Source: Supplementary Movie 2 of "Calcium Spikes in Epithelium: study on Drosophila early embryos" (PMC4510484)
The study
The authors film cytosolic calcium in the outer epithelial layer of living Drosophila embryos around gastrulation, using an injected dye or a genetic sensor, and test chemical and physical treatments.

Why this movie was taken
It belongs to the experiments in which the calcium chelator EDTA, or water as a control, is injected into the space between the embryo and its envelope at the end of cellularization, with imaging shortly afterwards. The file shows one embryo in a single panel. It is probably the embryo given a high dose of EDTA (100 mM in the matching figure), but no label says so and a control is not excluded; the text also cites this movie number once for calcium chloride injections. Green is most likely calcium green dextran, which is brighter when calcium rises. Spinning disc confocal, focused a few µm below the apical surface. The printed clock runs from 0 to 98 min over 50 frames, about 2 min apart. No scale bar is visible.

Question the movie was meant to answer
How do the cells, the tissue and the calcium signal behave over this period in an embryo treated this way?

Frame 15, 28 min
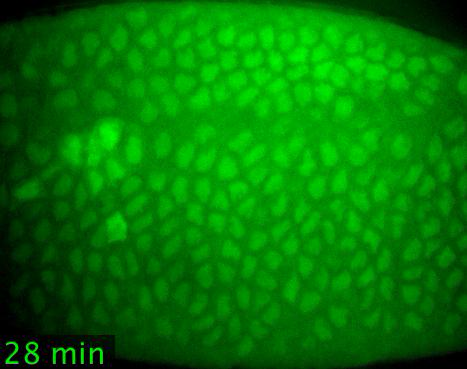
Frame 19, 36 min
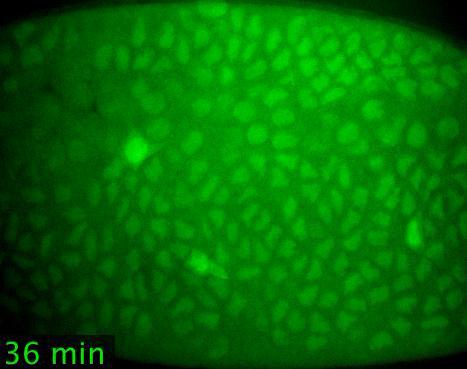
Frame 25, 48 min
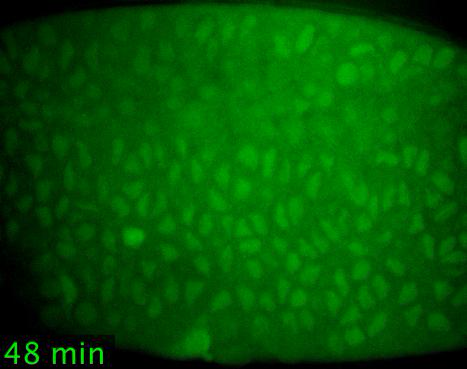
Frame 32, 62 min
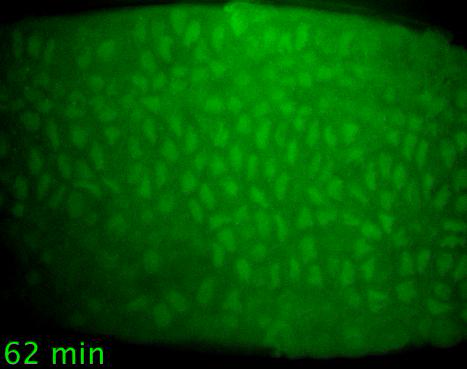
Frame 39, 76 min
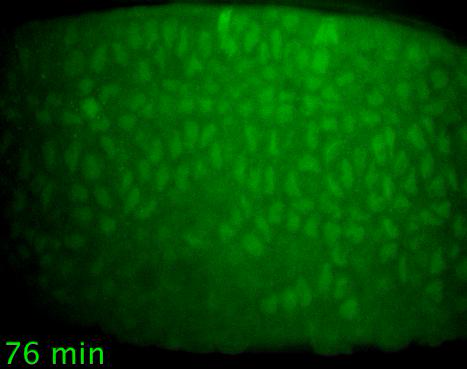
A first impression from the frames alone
Calcium flares may come before the local loss of nuclear dye contrast. Several calcium events occur where nuclei blur soon afterwards. The midline-side patch and long-lived cell (28 to 36 min) lie where midline blurring starts, from about 36 min. A lateral cell, bright from 40 to 50 min, lies close to where the lateral patch starts to blur at 56 min. The midline group at 72 to 76 min precedes blurring beside the midline at about 84 to 90 min. If blurring reports nuclear breakdown at mitosis, some flares may come from cells near mitotic entry or from neighbours strained by rounding cells. The association is inferred from few events, and some flares, such as the isolated one at 66 min, need not fit.

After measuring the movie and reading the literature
Calcium flares do not forecast nuclear blurring
In one fly embryo, 5 of 16 calcium flares were followed by nuclear blurring of the same spot within 20 minutes, about what chance predicts (3.8 to 4.7), so flares did not detectably forecast blurring.

The claim that calcium flares forecast local nuclear blurring is not supported: 5 of 16 interior flares were followed by blurring within 20 min, where 3.8 to 4.7 were expected from random places in the same frame. Varying the threshold gave 2 to 7 of 16 and never a p value below 0.3. The decisive tests, a histone marker and a division mutant, cannot be run on this movie, and no other movie resolves single nuclei.

The embryo first has to be identified. The file is labelled Movie 2, but its length, interval and ventral view match the legend of Movie 3, and its frames are the panels of Figure 6A. It is a spontaneously spiking embryo, not the EDTA one.

The dye marks nuclei against darker cytoplasm. From about 36 min this contrast vanishes first along the midline, later in patches of ectoderm. Midline cells dividing before ectoderm is known, so mitosis is the likely cause, but that is inferred.

I followed tissue flow, checked it on two bright cells, and recovered seven of nine visible blurring points. The misses include one in the dim lateral patch, and 16 events could reveal only a strong association.

Of the reader's three examples, one holds, one holds partly and one fails. The lateral cell bright from 40 min lost contrast by 56 min. The long-lived midline cell became diffuse at 48 min, but adjacent tissue had blurred about 10 min earlier, so it did not lead. The 72 min group kept its nuclei to at least 92 min while a neighbouring strip blurred; its four tracked positions lay in midline that had already blurred at 40 to 48 min.

One residue remains. Two cells stayed bright for 12 to 16 min, fading smoothly, against under 2 min for this dye in the paper, and lost contrast as the flare ended. But of four flare endings tested only two passed at one threshold and one at a stricter threshold; other long-lasting flares did not end this way. Sinking from focus is not excluded.

The source maps these flares and notes that spiking stops as interphase 14 ends, without a cell-level link to division. Calcium signals at nuclear envelope breakdown are long described in sea urchin. What is seen here is flares, blurring and no detectable excess association in one embryo; cause and mechanism are untested.

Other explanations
1. Flares mark or trigger imminent mitotic entry in general: about 5%. For: examples (a), (b) and the 34 min midline cell. Against: 5 of 16 is chance level; the 72 min group fails.
2. Only sustained elevations (12 to 16 min) are tied to contrast loss: about 8%. For: 2 clear interior cells. Against: of 4 flare endings tested, 2 passed within 6 min at threshold 0.7 (null 0.14 to 0.20 each; at least 2 of 4 expected by chance about 14% of the time, my arithmetic), only 1 of 4 at 0.6. The 72 to 80 min cell stayed bright in 5 frames and did not blur; rim cells bright for many frames from 64 and 70 min showed no clear blurring. Chosen after seeing the data.
3. Strain from rounding neighbours causes flares: about 10%. Untested here; no membrane marker. For: pressing the embryo raises spiking, and the 44 min flare lies beside blurred tissue. Against: the 28 min patch precedes visible rounding.
4. The two long-lived cells are sick or sinking out of the single focal plane: about 15%, for those cells only. Not excluded.
5. Bleaching, display or focus artefact: unlikely. Mean brightness halves, but flares are single-cell and contrast is normalised. Repeated brief spikes sampled every 2 min could mimic a sustained one; smooth decay argues against but does not exclude it.
(Rivals 3 and 4 can coexist with the main explanation.)

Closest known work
PMC4510484 (opened, read): the source and nearest paper. Same embryo, flares mapped, spiking declines as interphase 14 ends. What it lacks is a cell-level test against nuclear blurring; that test, done here, found no excess, so no positive finding is left as new.
PMC9247304 (opened, passages only): review citing calcium signals correlated with nuclear envelope breakdown, chiefly sea urchin (Poenie 1985; Steinhardt and Alderton 1988; Browne 1996). Same idea; different system, and no association detected here.
PMC12951602 (opened, passages only): mesectoderm divides before ectoderm in the Drosophila embryo. Matches the midline-first blurring; passages read do not mention calcium.
PMC12274442 (abstract only): calcium transients precede apical emergence in Xenopus skin; a different process.

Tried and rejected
A first contrast map normalised by local brightness was noisy in the dim left side and missed much of the lateral patch; replaced by a noise-corrected, column-normalised map. Rim flares were dropped from the main test because oblique view and dim background exaggerate brightness. A bright lower-left rim cell that disappears at 60 min was not accepted as a third long-lived case: its ending did not pass the 6 min test at any threshold and it may have left the plane. Testing other movies was rejected because single nuclei cannot be followed. Not run: histone or string-mutant comparison, membrane strain, any second embryo.

